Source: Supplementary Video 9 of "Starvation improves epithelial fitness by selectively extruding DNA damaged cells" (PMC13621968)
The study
The authors culture confluent monolayers of MDCKII cells, a dog kidney epithelial line, take nutrients away, and film how the layer responds. They are interested in extrusion, in which a cell is squeezed out of the layer, and in what autophagy and lysosomes do in cells that extrude and cells that do not.

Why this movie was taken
It is part of the tests of lysosome state during starvation. The cells are in HBSS, a salt solution used here as the starvation medium. They were transfected with pHLARE, a LAMP1 (lysosome membrane protein) construct carrying both sfGFP and mCherry: acidified lysosomes appear red, non-acidified ones yellow (green plus red). Only some cells show clear reporter signal. Widefield fluorescence is overlaid on grey phase contrast, in which extruding cells round up and turn phase-white. Single panel; one frame every 10 min; the printed clock runs from 00:00 to 03:50, read as h:min (the caption says h:min:sec). Scale bar 25 µm.

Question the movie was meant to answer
How acidic are the lysosomes in starved cells over time, and does this differ between cells that leave the layer and cells that stay?

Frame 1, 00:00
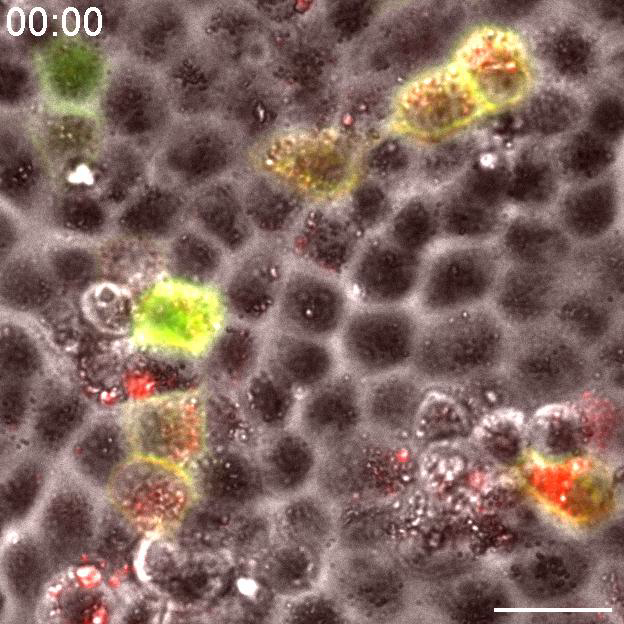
This is a confluent MDCKII epithelium, whose cells are held together by junctions linked to actomyosin and can squeeze out a neighbour without opening a gap. In other cells, nutrient loss lowers mTORC1 activity and raises autophagy, so survival draws on lysosomes, which proton pumps keep acidic enough for their hydrolases to recycle cargo. pHLARE reports that acidity: sfGFP, facing the lumen, is dimmed by acid while mCherry persists. The movie asks whether this acidity differs between cells that leave and cells that stay.

Most of the layer is intact and polygonal, but rounded, phase-bright or vacuolated cells in several clusters suggest that some are already extruding or dying; the clock may not mark the start of starvation. The reporter cells begin in different states. Two are dominated by sfGFP throughout: a bright angular cell beside a rounded neighbour, and, more dimly, the upper cell of a touching pair at the far-left edge. This is consistent with poorly acidified lysosomes, although heavy expression, reporter still in the secretory pathway or mCherry that has yet to mature could contribute. Others hold mCherry-dominated puncta, and one packs a dense mCherry-rich mass to one side, suggesting acidic lysosomes. Their sfGFP-rich rims probably include LAMP1 at the near-neutral cell surface, so the puncta are the better guide. Which of these cells will leave cannot yet be told.

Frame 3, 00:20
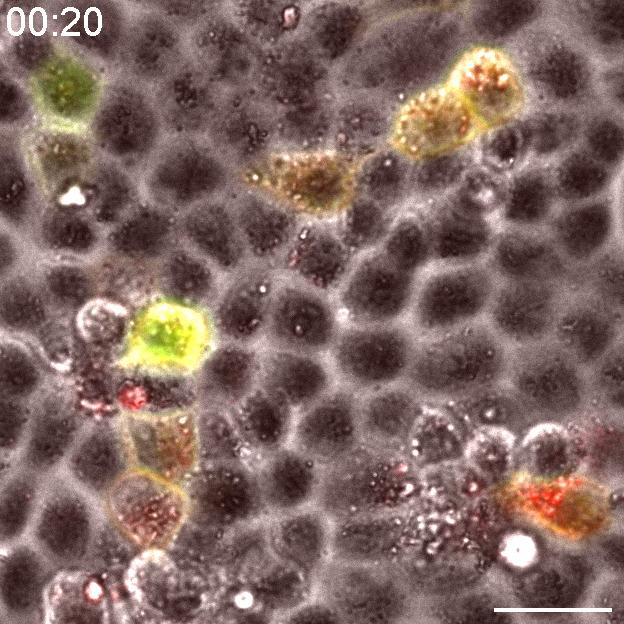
The starved layer stays closed while one reporter cell begins to change shape. The sfGFP-rich cell beside the rounded neighbour loses its angular outline and draws in slightly over 20 minutes, keeping a pointed corner. This could be early contraction toward extrusion, but it has not turned phase-white and may still settle back.

The strongest reporter change is in the upper far-left cell. Its mCherry rises by about half while its sfGFP holds steady, so its sfGFP-to-mCherry ratio falls from about 2.5 to 1.7. Acid quenching or bleaching alone should dim sfGFP, so this fits recently made reporter whose mCherry is still maturing; in yeast mCherry takes about 22-40 min against 5-7 min for sfGFP (PMC12350768). Delivery of new reporter into acidic lysosomes could also contribute. The spindle-shaped cell and the upper pair shift toward mCherry more modestly, mainly because sfGFP dims, in the spindle mostly within the first 10 minutes. Lysosomal acidification could contribute, but their rims shift too, so bleaching or focus may explain part of it.

A phase-white round body, about 7 µm across, appears at 00:10 beside the vacuolated cluster near the mCherry-rich cell. It may be a shed cell or a large fragment, but its origin is unseen. The mCherry-rich cell's compact mass loosens into distinct puncta, perhaps as lysosomes redistribute, while remaining mCherry-dominated.

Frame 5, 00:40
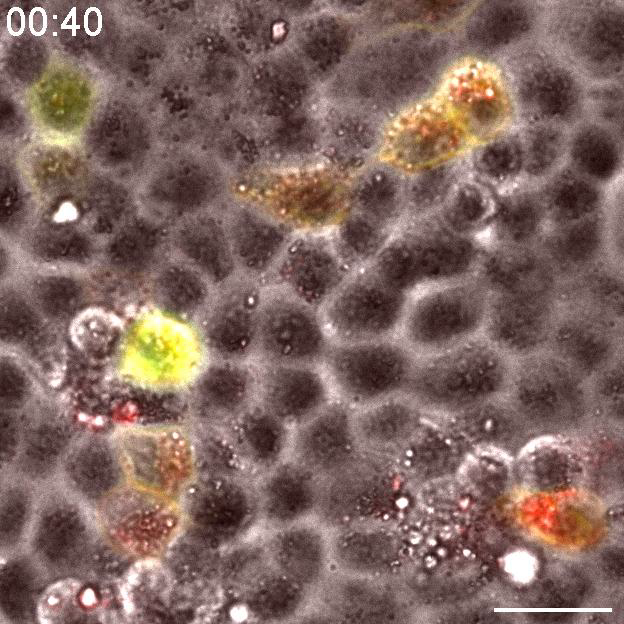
The starved layer remains closed, but its cells are changing shape unevenly. Beneath the upper reporter pair, an unlabelled cell draws into a small round body, passing through a brief phase-bright crescent and ending with a thin bright rim. That fits early extrusion, perhaps driven by cortical actomyosin contraction. Its neighbour loses its own bright rim and darkens again, so a bright outline alone does not commit a cell to leaving.

The sfGFP-rich cell withdraws its pointed corner and becomes more compact, supporting contraction, yet it is still not phase-white. Its interior moves slightly from sfGFP-dominated toward mixed signal, too little to show acidification. The mCherry-rich cell also shortens and rounds as its puncta merge again into a dense mass; the earlier loosening was therefore transient, perhaps a focus effect. Its lysosomes still appear acidic, so compaction occurs in both reporter states. Beside it, the vacuolated debris holds larger refractile vesicles, consistent with continuing breakdown.

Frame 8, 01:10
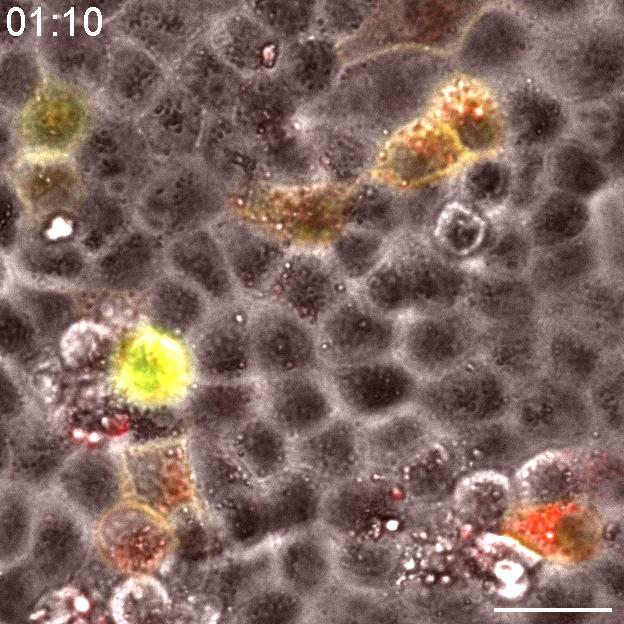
The unlabelled cell beneath the upper reporter pair goes further toward extrusion. Its partial bright rim closes into a complete ring as it rounds up and its outline separates from its neighbours, while the layer around it stays gap-free. This took about 30 minutes, slow enough for gradual cortical contraction with neighbours closing in, rather than sudden lysis. It carries no clear reporter signal, so its lysosomal acidity is unknown.

Among reporter cells, rounding still does not track one lysosomal state. The sfGFP-rich cell becomes nearly circular yet stays sfGFP-leaning and not fully phase-white. The lower cell of the left pair also rounds inside a distinct rim, but keeps mCherry-dominated puncta, suggesting that its lysosomes remain acidic. The mCherry-rich cell likewise remains mCherry-dominated. The upper far-left cell does not round, but it is no longer clearly sfGFP-rich: over the 70 minutes so far its mCherry has more than doubled at nearly steady sfGFP, bringing the two close to equal, with mCherry-leaning puncta at its centre. Its dimmer partner has shifted the same way. Maturing mCherry or delivery of reporter to acidic lysosomes fits this better than sfGFP bleaching.

Beside the mCherry-rich cell, the phase-white body opens into an irregular, hollow shape with a bright flap, probably a shed cell or fragment breaking down. The upper pair keeps its mixed puncta and shows no clear acidity change.

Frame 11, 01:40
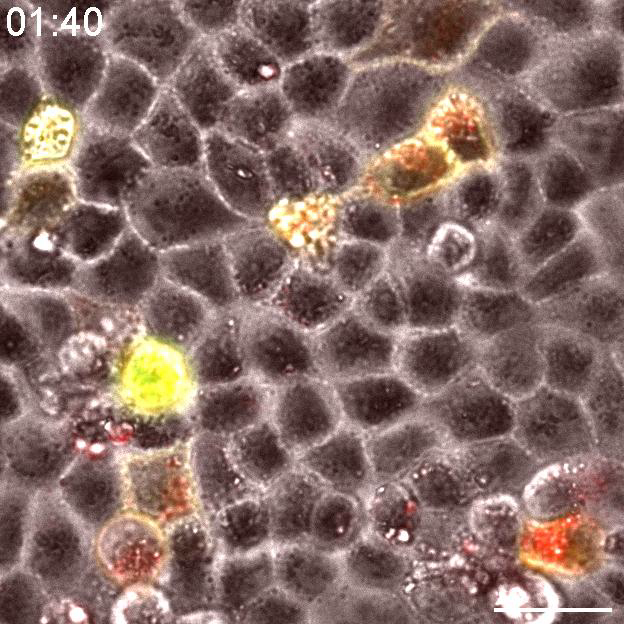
Two reporter cells now contract sharply and turn phase-white, as expected of extruding cells. The spindle-shaped cell and the upper far-left cell keep their shape until 01:20, become coarse and refractile by 01:30, then tighten by 01:40. The spindle shortens from about 26 to 17-19 µm and breaks into bright lobes, probably blebs formed under strong actomyosin contraction, perhaps with apoptosis. The large neighbour beside its withdrawn tip extends a point into the vacated space, keeping the layer closed. Borders sharpen well beyond these cells, so focus may contribute along with any tension.

Both cells turn pale yellow, but their phase-white light saturates the image and would do this by itself. Where the reporter can still be read, the spindle moves modestly toward sfGFP (sfGFP-to-mCherry ratio about 0.63 to 0.75), compatible with some lysosomal deacidification or with surface LAMP1 crowding inward. The far-left cell stays near 1.1, so its collapse brings no clear change. The upper pair and mCherry-rich cell stay in place with mCherry-rich puncta.

Beside the mCherry-rich cell, the opened phase-white body expands into a hollow sphere about 13 µm across, with a bright arc around a bright core, perhaps a dying cell taking up water. Slow rounding does not set the order of collapse: the sfGFP-rich cell and the ringed unlabelled cell persist, while these two, quiet until 01:20, go first.

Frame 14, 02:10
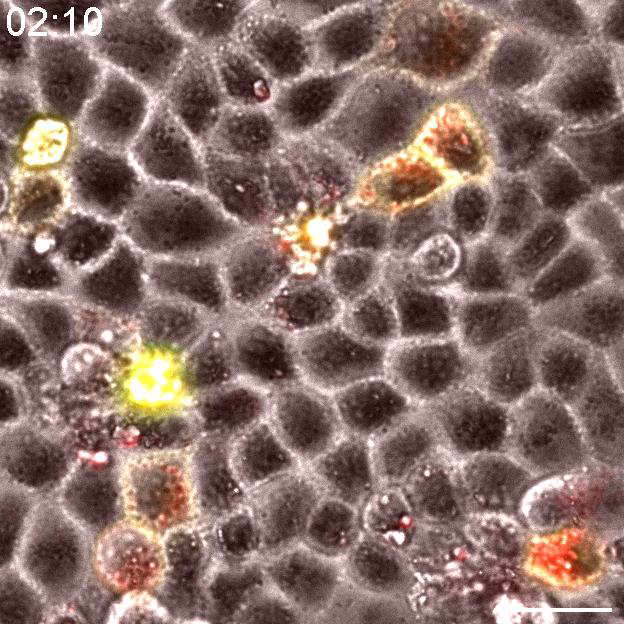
The sfGFP-rich cell now moves from slow rounding to abrupt collapse. It stays smooth and round through 01:50, turns coarse and bright by 02:00, and is a smaller, lobed, phase-white body by 02:10. Its long rounding was therefore probably an early stage of extrusion. Its signal was sfGFP-dominated well before this, so poor acidification may precede its exit, though heavy expression or immature mCherry remain alternatives.

The spindle cell's lobes spread into smaller bodies around a bright core, which favours apoptotic-like fragmentation. The upper far-left cell instead shrinks as one compact body, so collapsed cells do not all break up at the same pace. No gap opens around any of them, as expected if neighbours close in.

All three now look pale yellow, but mostly because phase-white light saturates them. Where the reporter can be read, collapse brings no lasting shift toward sfGFP: the sfGFP-rich body stays close to 1.1 sfGFP to mCherry, the far-left cell close to equal, and the spindle falls back from about 0.75 to 0.6, mCherry-leaning again. The upper pair, the left pair's lower cell and the mCherry-rich cell keep mCherry-rich puncta and stay in place, consistent with acidic lysosomes. A large flat reporter cell above the upper pair, now mostly in view, is also mCherry-leaning and unrounded.

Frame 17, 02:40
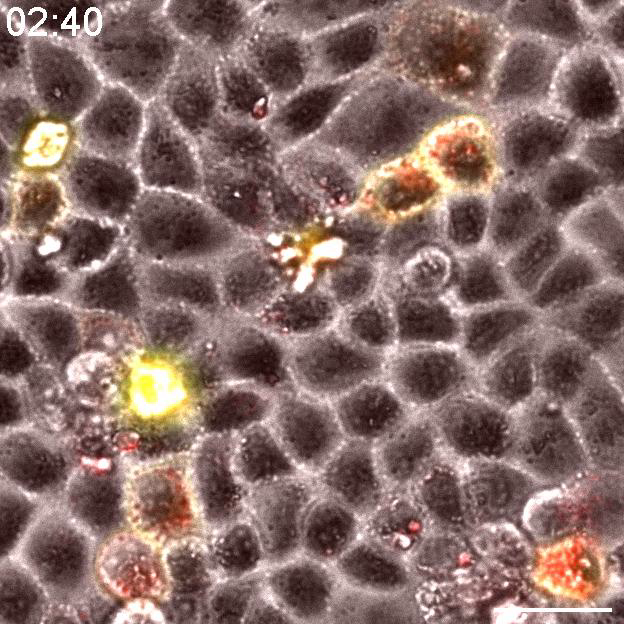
The three collapsed cells change shape but remain on or in the layer, and no further reporter cell turns phase-white. The spindle cell's many small bodies around a bright core give way by 02:30 to a few larger, elongated phase-white lobes. Some were therefore perhaps connected blebs rather than separate fragments; blebs merging or the remnant turning over could both explain this, and a dying cell remains likely. The sfGFP-rich cell tightens from lobed to more compact and keeps its strong yellow signal, while the upper far-left cell holds as one angular body. Their persistence suggests that expulsion and detachment are separate steps.

The upper pair becomes modestly rounder and shorter, perhaps from contraction or pulling by neighbours, yet keeps mCherry-rich puncta. The mCherry-rich cell and the lower cell of the left pair also stay, with no clear deacidification. The unlabelled ringed cell has now stayed ringed for 90 minutes, tightening slightly without turning phase-white, so rounding can stall before collapse.

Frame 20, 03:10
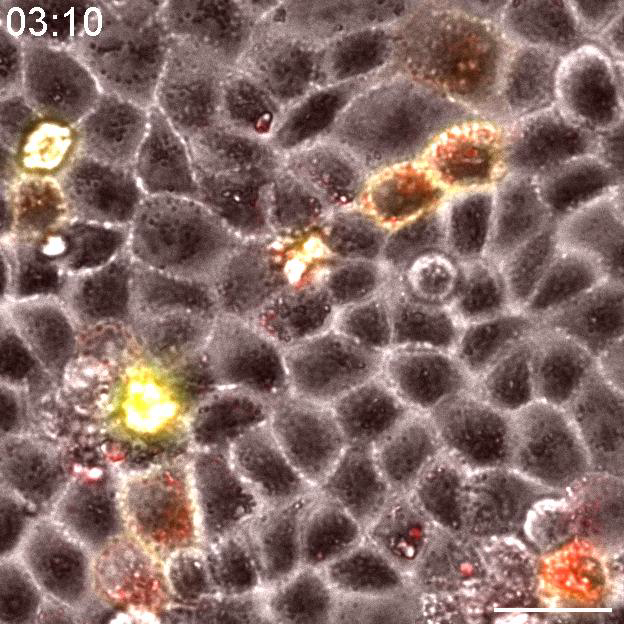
The collapsed cells keep remodelling without leaving the field, and no further reporter cell turns phase-white. The spindle remnant holds its elongated lobes through 03:00, then draws into a smaller, dimmer cluster by 03:10, with mCherry-leaning specks around it. This favours continuing breakdown, although some lobes may have detached or left focus. Its specks cannot be read as re-acidified lysosomes, because fading phase-white light also reveals mCherry. The sfGFP-rich body becomes lobed again but stays strongly yellow, and the upper far-left cell keeps its compact angular outline with slightly softer corners.

Two unlabelled cells show that rounding need not lead straight to exit. The ringed cell becomes more evenly circular but does not shrink, staying close to 10 µm across its bright rim, so its extrusion remains stalled. A larger cell at the upper-right edge draws into an oval with a bright rim, strongest at 03:00, and may be starting to contract.

Cells that stay retain mCherry-rich puncta, consistent with acidic lysosomes. The upper pair rounds no further, and the rim of the left pair's lower cell fades as its outline broadens slightly, suggesting partial relaxation if focus is not responsible.

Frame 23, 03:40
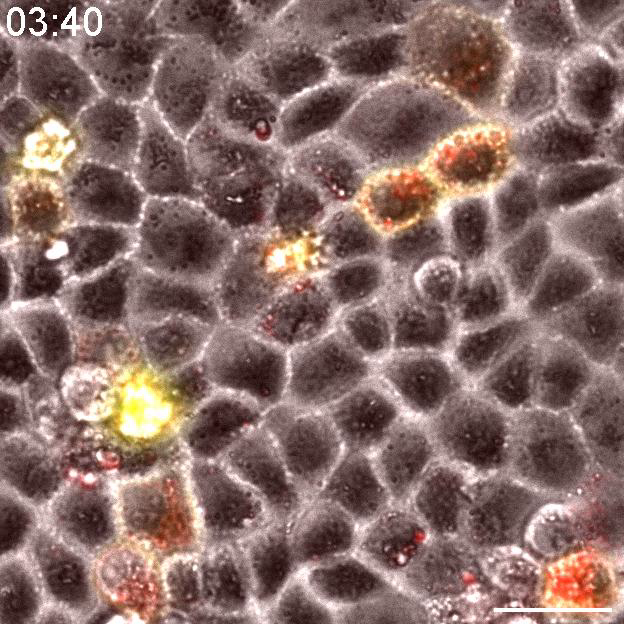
The collapsed cells keep breaking down on the layer, and no new reporter cell turns phase-white. The upper far-left cell stays compact and oval through 03:30, then becomes a coarse cluster of lobes by 03:40, about two hours after it collapsed. Compact collapse and break-up may therefore be stages of one process that cells pass through at different speeds. The spindle remnant flattens and loses much of its phase-white light, and what remains is mCherry-leaning, slightly more so than before it collapsed. It therefore gives no evidence of lasting deacidification, although a broken-up cell may no longer have lysosomes to report on. The sfGFP-rich body stays strongly yellow.

Rounding remains reversible or slow. The unlabelled upper-right cell's bright rim fades as it widens and regains corners, whereas the ringed cell keeps its size, its rim brightest on one side, without collapsing. Next to the mCherry-rich cell, an unlabelled neighbour capped by a bright crescent fills out from an indented to a nearly circular outline, probably rounding up or swelling.

Cells that stay, including the mCherry-rich cell, keep mCherry-rich puncta, consistent with lysosomes still acidic after hours of starvation.

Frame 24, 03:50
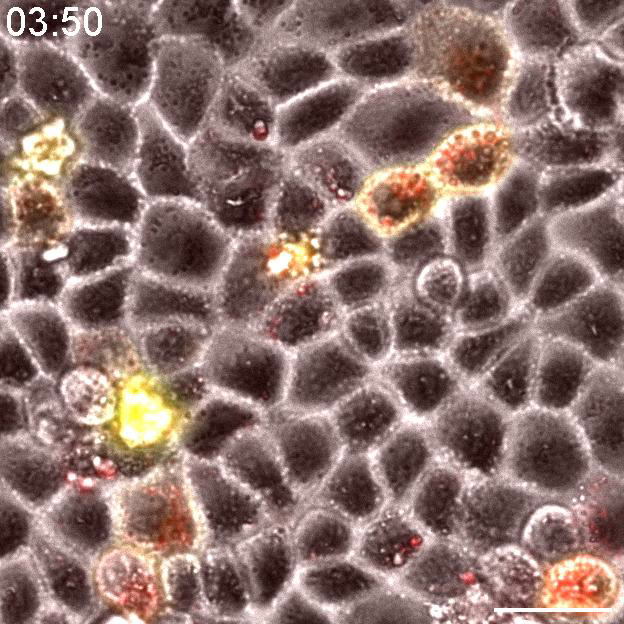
The starved layer ends the movie still closed, with no further reporter cell collapsing. The three collapsed cells remain on it as lobed bodies. The spindle remnant changes only slightly, the upper far-left cell's lobes spread a little further, and the sfGFP-rich body keeps its strong yellow signal. The unlabelled ringed cell closes its rim again without turning phase-white. The upper-right cell that had lost its rim spreads wider, supporting relaxation, although its beaded border could mean ruffling or strained junctions.

The mCherry-rich cell becomes a smoother oval with a clearer rim, perhaps renewed rounding or just a focus change, yet stays mCherry-dominated. The upper pair also keeps mCherry-rich puncta.

Across the movie, cells that stay thus appear to keep acidic lysosomes for nearly four hours. The three that collapse share no single reporter state. Two began sfGFP-rich, but both moved toward mCherry before collapsing; the spindle was already mCherry-leaning, like the upper pair beside it, and shifted toward sfGFP only briefly at 01:40-01:50. Much of their final pale yellow is phase-white light. Whether deacidification drives exit therefore remains open, and three cells are few.

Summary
A starved epithelium relies on lysosomes, kept acidic by proton pumps, to recycle its contents, while neighbours can close around cells being squeezed out. At 00:00 the layer was closed but already held rounded, vacuolated cells. Two reporter cells, the central one and the upper far-left one, were sfGFP-rich; others held mCherry-rich puncta. Over the first 70 minutes several cells rounded slowly, probably by actomyosin contraction, and the upper far-left cell's mCherry more than doubled at nearly steady sfGFP. The spindle cell and upper far-left cell collapsed into phase-white bodies at 01:30–01:40, and the central sfGFP-rich cell followed at 02:00–02:10. The spindle broke into lobes, suggesting apoptosis, and the upper far-left cell became lobed by 03:40. All three remained on the layer, without visible gaps, at 03:50, so shedding was not seen. The upper pair, the flat cell above it, the left pair, the lower far-left cell and the mCherry-rich cell stayed.

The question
The movie answers only partly. Most staying cells have mCherry-rich puncta, consistent with acidic lysosomes through 03:50; amino-acid starvation also left lysosomes acidic in HEK293T cells carrying a similar LAMP1 probe (PMC8205096). The upper pair moves steadily toward mCherry as its sfGFP dims, so its lysosomes may acidify, although bleaching could do the same.

A difference in cells that collapse is suggested but not established. Two of the three were sfGFP-rich at 00:00, consistent with poorly acidified lysosomes, and ended with sfGFP and mCherry nearly equal, above every staying cell. Yet both moved toward mCherry before collapsing. In the upper far-left cell this came from rising mCherry, as expected of recently made reporter, because mCherry matures more slowly than sfGFP (PMC12350768). The spindle was mCherry-leaning just before collapse, like the upper pair beside it; its ratio rose only from about 0.63 to 0.75 at 01:40–01:50, then fell to 0.6 by 02:10. The pale yellow of collapsed cells is largely phase-white light. Diffuse reporter, surface LAMP1, few cells, and no pH calibration or fed pHLARE control limit the reading.

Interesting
1. The touching far-left cells part ways: the upper collapses and the dimmer lower one stays, although both gain mCherry at nearly steady sfGFP over the first 70 minutes. Lysosome state might predispose a cell to leave, heavy or recent expression might be toxic, or reporter state may be unrelated to fate. The fates are clear, the cause is uncertain. Tracking cells with matched, stable expression and an independent pH probe would test this.

2. Rounding can stall or reverse. The unlabelled ringed cell stays rounded from 01:10 to 03:50, near 10 µm across and no smaller late on, without turning phase-white, while the upper-right cell, ringed at 03:00–03:10, spreads by 03:50. In another study, epithelial cells that shrank briefly rarely failed to extrude (PMC12571905), so a stall this long is notable. Extrusion may have a reversible contractile stage; I am moderately sure, since focus affects rims. Live myosin and caspase reporters with z-stacks would test it.

3. Otherwise unlabelled cells hold mCherry-channel specks, including one below the spindle cell from 00:00, before that cell collapsed. They could be engulfed debris from earlier deaths, weak expression or autofluorescence; my confidence is low. Untransfected controls and mixed labelled and unlabelled cultures would distinguish these.

